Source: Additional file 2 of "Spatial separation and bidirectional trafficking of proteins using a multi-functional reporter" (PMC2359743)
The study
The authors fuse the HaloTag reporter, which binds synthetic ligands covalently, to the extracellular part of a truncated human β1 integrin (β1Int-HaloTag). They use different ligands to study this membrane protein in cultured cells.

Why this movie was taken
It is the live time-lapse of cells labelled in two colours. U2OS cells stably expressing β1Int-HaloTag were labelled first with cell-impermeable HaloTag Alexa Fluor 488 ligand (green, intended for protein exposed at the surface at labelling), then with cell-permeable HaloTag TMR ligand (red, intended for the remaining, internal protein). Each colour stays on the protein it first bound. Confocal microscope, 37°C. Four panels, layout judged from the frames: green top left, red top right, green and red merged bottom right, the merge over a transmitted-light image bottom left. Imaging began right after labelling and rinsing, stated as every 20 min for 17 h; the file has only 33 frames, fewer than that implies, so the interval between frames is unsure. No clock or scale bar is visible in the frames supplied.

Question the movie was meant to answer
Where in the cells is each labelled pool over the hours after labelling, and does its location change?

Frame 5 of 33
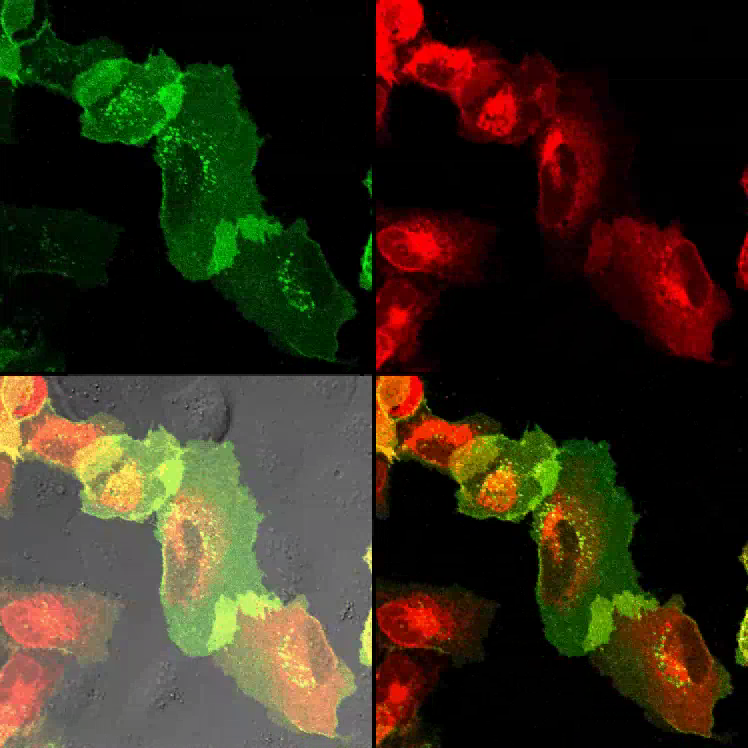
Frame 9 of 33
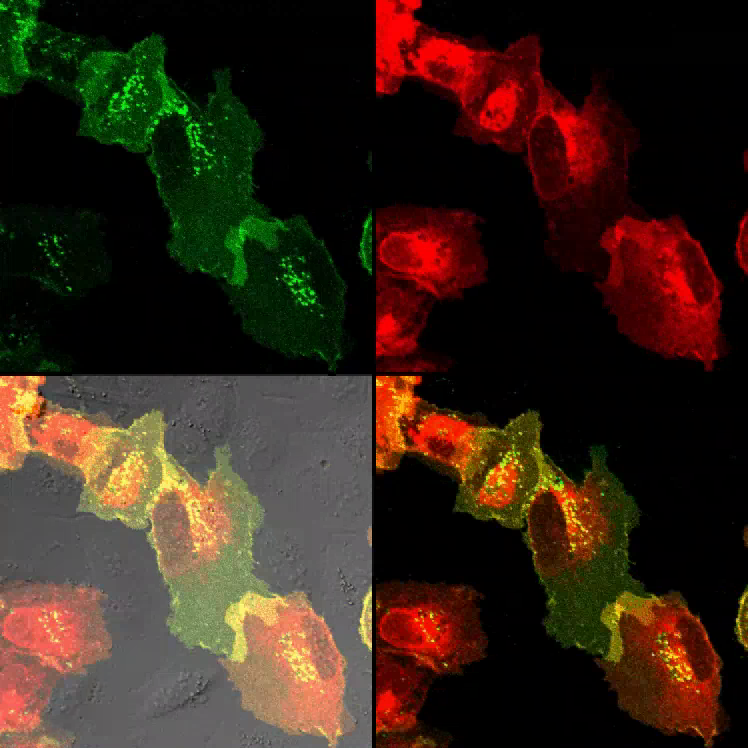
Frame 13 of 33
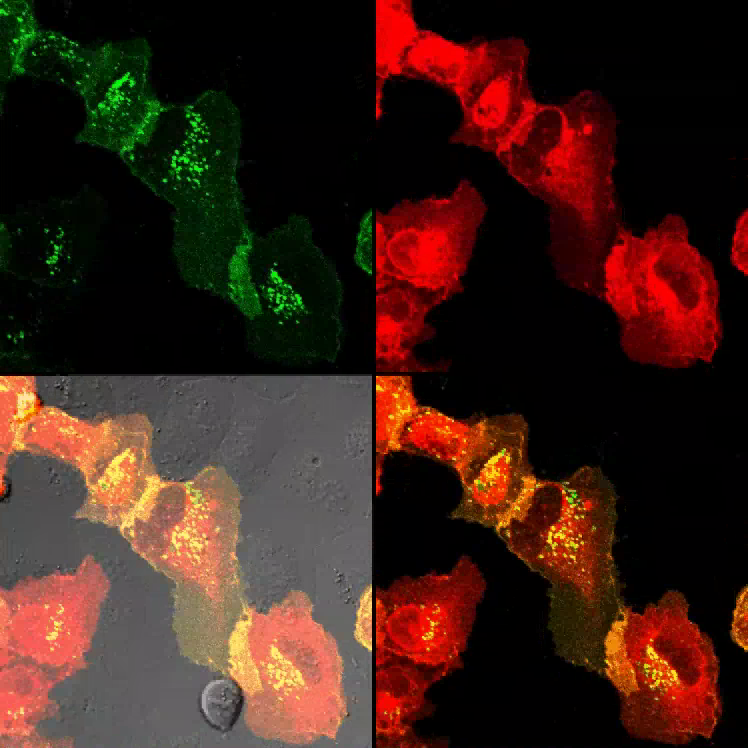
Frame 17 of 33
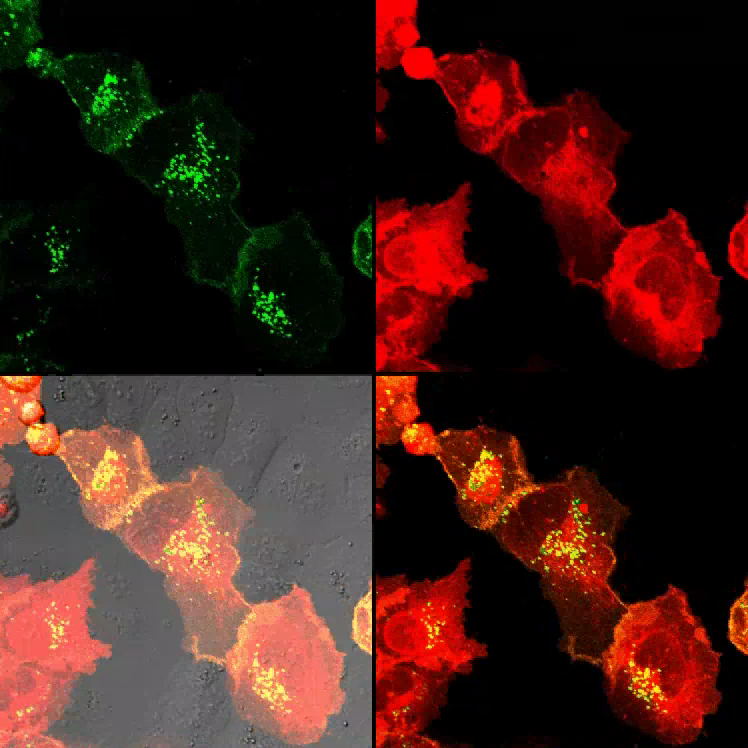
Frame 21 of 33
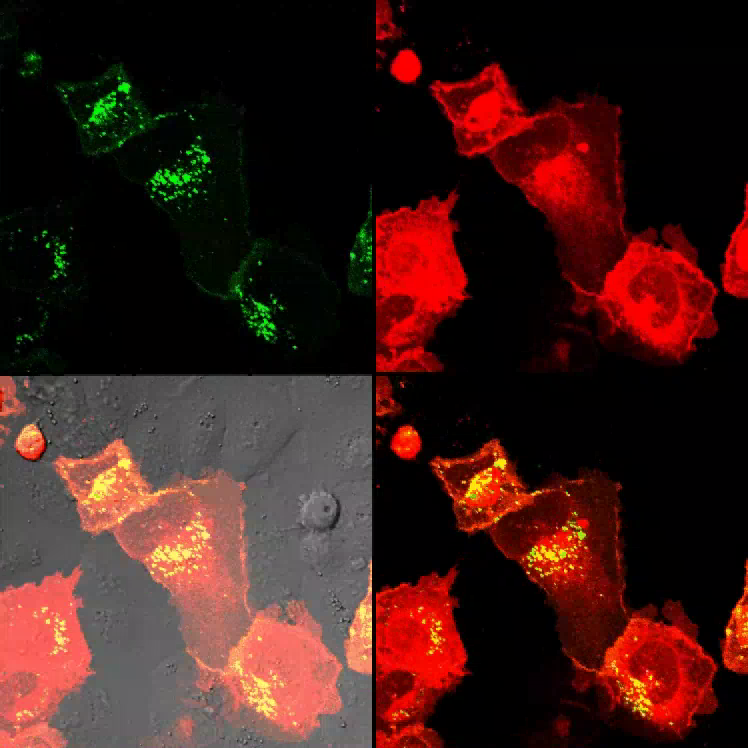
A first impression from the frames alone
TMR-labelled integrin reaches the surface but does not build spots as the Alexa-labelled cohort did. Seen: Alexa 488 goes from a sheet to bright perinuclear spots within about four to eight frames. TMR lines margins from about frame 9, yet over the next dozen or more frames TMR forms no comparable spot population in the middle cell, where display saturation is least severe. Inference: if both cohorts were handled alike, TMR should follow with a similar delay. Internalisation may have been a burst triggered by labelling, rinsing or return to 37°C, the charged Alexa ligand may alter sorting, or the spots may be a terminal compartment to which the later cohort is delivered slowly. Bright TMR-rich cytoplasm could also hide matching spots.

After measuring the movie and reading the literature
Red integrin shows no spots in one cell
In one of four cells measured, red-labelled integrin clearly lost any overlap with the spots built by green-labelled integrin, but two other cells kept the overlap, and red kept increasing for hours, so the movie cannot show that later-arriving integrin is handled differently.

The question is whether integrin reaching the surface later (red, TMR) follows the earlier surface cohort (green, Alexa 488) into perinuclear spots. The decisive tests, a colour swap, a blocker of leftover TMR and unsaturated stacks, cannot be run on this movie, and the one sensitivity test I could run was only moderate.

The observation holds in one of four cells. In the middle cell red detail matches green spots in 6 of 6 frames from 3 to 8, then in 0 of 18 frames from 15 to 32, while green spot contrast keeps rising. The lowest cell, also named by the first reader, matches in 8 of 12 frames from 15 to 26 and the upper cell in 12 of 12; the left cell is too saturated to judge. In the cells that match, the match begins before red lines the margins, so it is better read as protein already internal at labelling, or shared perinuclear membranes, than as a second wave of uptake. That reading is inference.

How firm is the absence? Artificial spots at 30% of local red were detected in 4 of 4 frames, fewer at 20%. Spots added at slopes 0.14, 0.34 and 0.54 were detected in 0, 3 and 7 of 10 tests. An equal-yield model predicts 0.34-0.54 without delay and 0.14-0.33 with four frames' delay, against 0.01-0.02 measured. Prompt equal handling looks unlikely in that cell; delayed equal handling is not excluded.

The comparison has a deeper flaw. A fixed red cohort should not grow, yet red in the field rises 2.4-fold while green falls about six-fold. About four cells that began black brighten in a nuclear-rim and Golgi-like pattern without green. Leftover TMR binding new protein is the simplest cause and a known confound, but it is untested here; focus, gain or dim cells moving in remain possible. If true, red is an open-ended supply, and the premise that it should follow as a second pulse fails.

The paper says the movie ends with the red surface pool internalising, without measurement. Its 12 h image shows granular red near green puncta; Additional file 1 covers only minutes. Loss of TMR in lysosomes is a weak rival because ligand-bound HaloTag resists degradation there. I rate this a single-cell asymmetry, probably explained by labelling design and image contrast, of low interest.

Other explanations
1. Real difference of fate (later cohort internalised slower, or a labelling/rinsing burst), about 12%. For: middle cell 0 of 18 late frames while lamella red stays about 90-115 in frames 16-32. Against: one cell; 2 of 4 differ; weak sensitivity; red supply not closed.
2. Alexa charge alters sorting, or TMR is lost in lysosomes while Alexa stays, about 8%. For: dye and cohort fully confounded; early red overlap disappears in the middle cell. Against: ligand-bound HaloTag, shown with TMR, resists lysosomal proteolysis (PMC9385206).
3. Display limits alone (saturation, compression, focus), about 15%. For: injected spots are attenuated by clipping and recompression; saturation dominates the lowest and left cells late. Against: middle-cell saturation at most 4% in frames 13-19.
4. The early overlap is only shared perinuclear membranes (Golgi beside endosomes) or receptor already in endosomes at labelling, about 5% as a full account; compatible with the best explanation.
For red growth, alternatives to leftover TMR: focus, flattening, gain, or dim cells moving in. Gradual brightening in place with green falling argues against a plain gain change, but the cells could not be tracked back in transmitted light.

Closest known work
Nearest for the explanation: PMC7255903 (opened by keyword): retained or incompletely bound HaloTag dye confounds old and new protein; blocker proposed. Differs: soluble tag in neurons/HEK cells, no surface cohort. Nearest for the system: PMC5603536 (opened by keyword): beta1 integrin with ecto-HaloTag, Alexa 488 then permeant SiR647; 20-25% of surface signal endocytosed in 40 min into vesicles. Same order of labelling; I saw no comparison of second-cohort spots in the passages read. PMC9385206 (opened by keyword): ligand-bound HaloTag persists in lysosomes; bears on rival 2. PMC13618287 (opened by keyword): review of pool-selective labelling. PMC8163392, PMC4447269: abstracts only. Left as new: only the single-cell loss of red-green overlap in this movie, and the likely, untested, leftover-dye problem in this dataset.

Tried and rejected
Red peak counts in the spot area equal green (about 20-40) but follow graininess, so not evidence of spots. Unsubtracted exposure model gave predicted slopes above 1, inflated by ER red; conservative version in a check. My first statement that spots at 20-30% of local red would mostly have been found was too strong and is narrowed by a check. Panel shift between merge and single panels is zero, which does not test optical offset. Crosstalk: frame-1 strip with green 188 has red 38, upper bound only; zero slope in the middle cell with bright spots argues against bleed-through. A round mark near the right-hand cells was considered as a mitosis marker and dropped as possible debris. Left cell: uninformative. Searches for a two-cohort fate comparison found no direct match.

